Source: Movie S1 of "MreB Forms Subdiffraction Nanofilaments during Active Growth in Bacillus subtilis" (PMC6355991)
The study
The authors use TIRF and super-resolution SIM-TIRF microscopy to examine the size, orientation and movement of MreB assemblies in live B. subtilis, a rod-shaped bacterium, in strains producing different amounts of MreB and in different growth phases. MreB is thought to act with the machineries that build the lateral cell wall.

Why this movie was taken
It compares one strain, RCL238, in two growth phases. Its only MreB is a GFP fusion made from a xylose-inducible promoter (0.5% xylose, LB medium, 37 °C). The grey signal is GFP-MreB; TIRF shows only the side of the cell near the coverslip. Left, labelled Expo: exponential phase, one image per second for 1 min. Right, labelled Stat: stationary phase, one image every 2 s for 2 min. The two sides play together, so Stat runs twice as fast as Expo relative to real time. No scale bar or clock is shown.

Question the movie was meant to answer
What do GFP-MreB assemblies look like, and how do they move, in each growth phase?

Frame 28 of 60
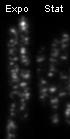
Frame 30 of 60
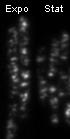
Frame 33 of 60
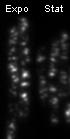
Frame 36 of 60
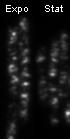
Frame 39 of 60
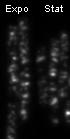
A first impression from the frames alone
One MreB site shuttles back and forth across the cell along the same tilted path, with a long pause at one turn. Seen: the notes describe this site as separate events, but read end to end a bright peak stays in nearly the same axial zone for about 33 s. It reverses heading several times. It moves inward (about 27-33), back toward the far flank (34-39), inward again (41-46), then stays almost still for about 8 s (46-54), and finally returns to the far flank (54-60). The last inward and outward legs have similar speeds by eye, about a twentieth of the cell's width per second. The peak tends to lie a little higher in the cell when inward and lower near the flank, as if it retraces one oblique track. Established: elongation complexes are reported to pause and reverse, explained by opposed synthesis complexes pulling one filament (PMC11208587). Inference: one filament or small bundle is tugged both ways on a fixed track, rather than circling. If so, some patches counted as moving make little net progress round the girth. Identity is the weak point, because successive filaments could replace each other at this site.

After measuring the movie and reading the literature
Apparent MreB shuttle is at least two spots
A bright MreB spot that seemed to shuttle back and forth across a growing bacterium is really at least two spots in succession, and whether the second one truly turned back cannot be settled here, although real turns do appear in the paper's sharper movie.

What the claim needs first: proof that one filament is followed throughout. That needs sparse labelling and cannot be run here, and the tests that can be run mostly went against it.

MreB filaments ride around the rod with enzymes that build the side wall. The reader saw one bright spot shuttle across an exponential cell for 33 s on one tilted path, pausing at a turn, and proposed a filament tugged both ways.

The zigzag is in the pixels. The brightest peak goes inward, appears at the flank again at frame 37, goes inward, stalls for about ten seconds near mid-width and goes outward to frame 60. Drift and repeated frames do not explain it.

But 0 of 3 turns is proven to be one spot. At frames 36-39 two spots coexist, 3-4 pixels apart: the old one fades inward while another stands near the flank. The path is not shared either: slope 0.05 inward, 0.39 outward. The last turn, around frame 50, stays open. Its legs have similar speeds and the trace is unbroken. Yet the spot broadens and gains fluorescence as it leaves, much as at the known handover, and a remnant stays behind. I give reversal about 45% and handover about 50%. Simulated filaments that never reverse make similar long zigzags in two or three of eight cells.

The paper's Movie S2 is sharper, and there real turns look likely. In SIM-TIRF of the same strain, 4 of 46 moving tracks turn near mid-width with no other bright peak within 200 nm. Simulated cells without reversals gave 2 of 220 at a similar density, and cells with reversals gave about 5-7%. The clearest goes out, waits about 7 s and comes back on nearly one row. This is one movie with two columns of cells, so I claim it for that movie only.

The source paper does not mention reversals or pauses and argues against tug-of-war. Its four figures and three supplementary figures show none. A 2017 study in dense-label TIRF found arguably one reversal in 312 traces. A 2024 study with sparse labels found reversals and pauses frequent and explained them by opposed synthesis complexes. That mechanism is taken from the literature and is untested here.

So this finding is a crowded site misread as a shuttle. The behaviour proposed is real in this protein, but already known.

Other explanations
1. One filament, one reversal in f37-60 after a swap at f36: about 45%. Evidence as above.
2. One filament shuttling for 33 s on one oblique track (the reader's reading): under 5%; contradicted by two spots at f36-39 and unequal slopes.
3. Random or constrained diffusion: about 5%; against it are the straight legs at 0.7-0.8 px/s.
4. Drift, display scaling or cell-edge projection: under 5%; neighbouring sites move differently and the turn at x about 22.5 lies near mid-width, about 24.3.

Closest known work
Nearest: PMC11208587 (passages opened). Sparse MreB-HaloTag filaments in B. subtilis frequently reverse and pause; 51% of processive runs end so; median pause 27 s; explained by opposed synthesis complexes; it notes earlier TIRF-SIM reports of isolated reversals. Same protein, species and behaviour; differs in sparse label and full-circumference view.
PMC5467245 (passages opened): 312 kymographs, pauses under 2%, arguably one potential reversal, crossings 7%. Same type of dense TIRF data; opposite weight.
PMC5854468 (opened): no filament reversal found by the searched words. PMC7468405: not opened.
Left as new: nothing about mechanism; at most a small count of turns in a published movie whose text does not mention them.

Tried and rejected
Could not be run: a test of filament identity (sparse label) and an enzyme channel; neither exists in these files.
Nearest-peak linking gives one 40-frame track with 3 reversals; rejected because of the resolved swap. My first reading, that the last leg was somewhat more likely than not one reversing filament, was lowered after the width and volume test went against it.
Movie S1 reversal counts do not separate models: real cells gave 0 and 3 tracks with at least 2 reversals; simulations without reversal averaged 0.25-1.0 (up to 3), with 1/min 0.9-1.75; no-reversal cells made such tracks of 33 frames or more in 2-3 of 8. Simulation settings are my choices.
Movie S2: any turn of at least 160 nm occurred in 16 of 46 moving tracks, but 12 of these 16 failed the isolation or mid-width rule, and the no-reversal model gives 13% by itself at similar density. Row-normalised kymographs mix neighbouring rows, for example f34-38 at y 84. Two Movie S2 runs failed on an axis error.

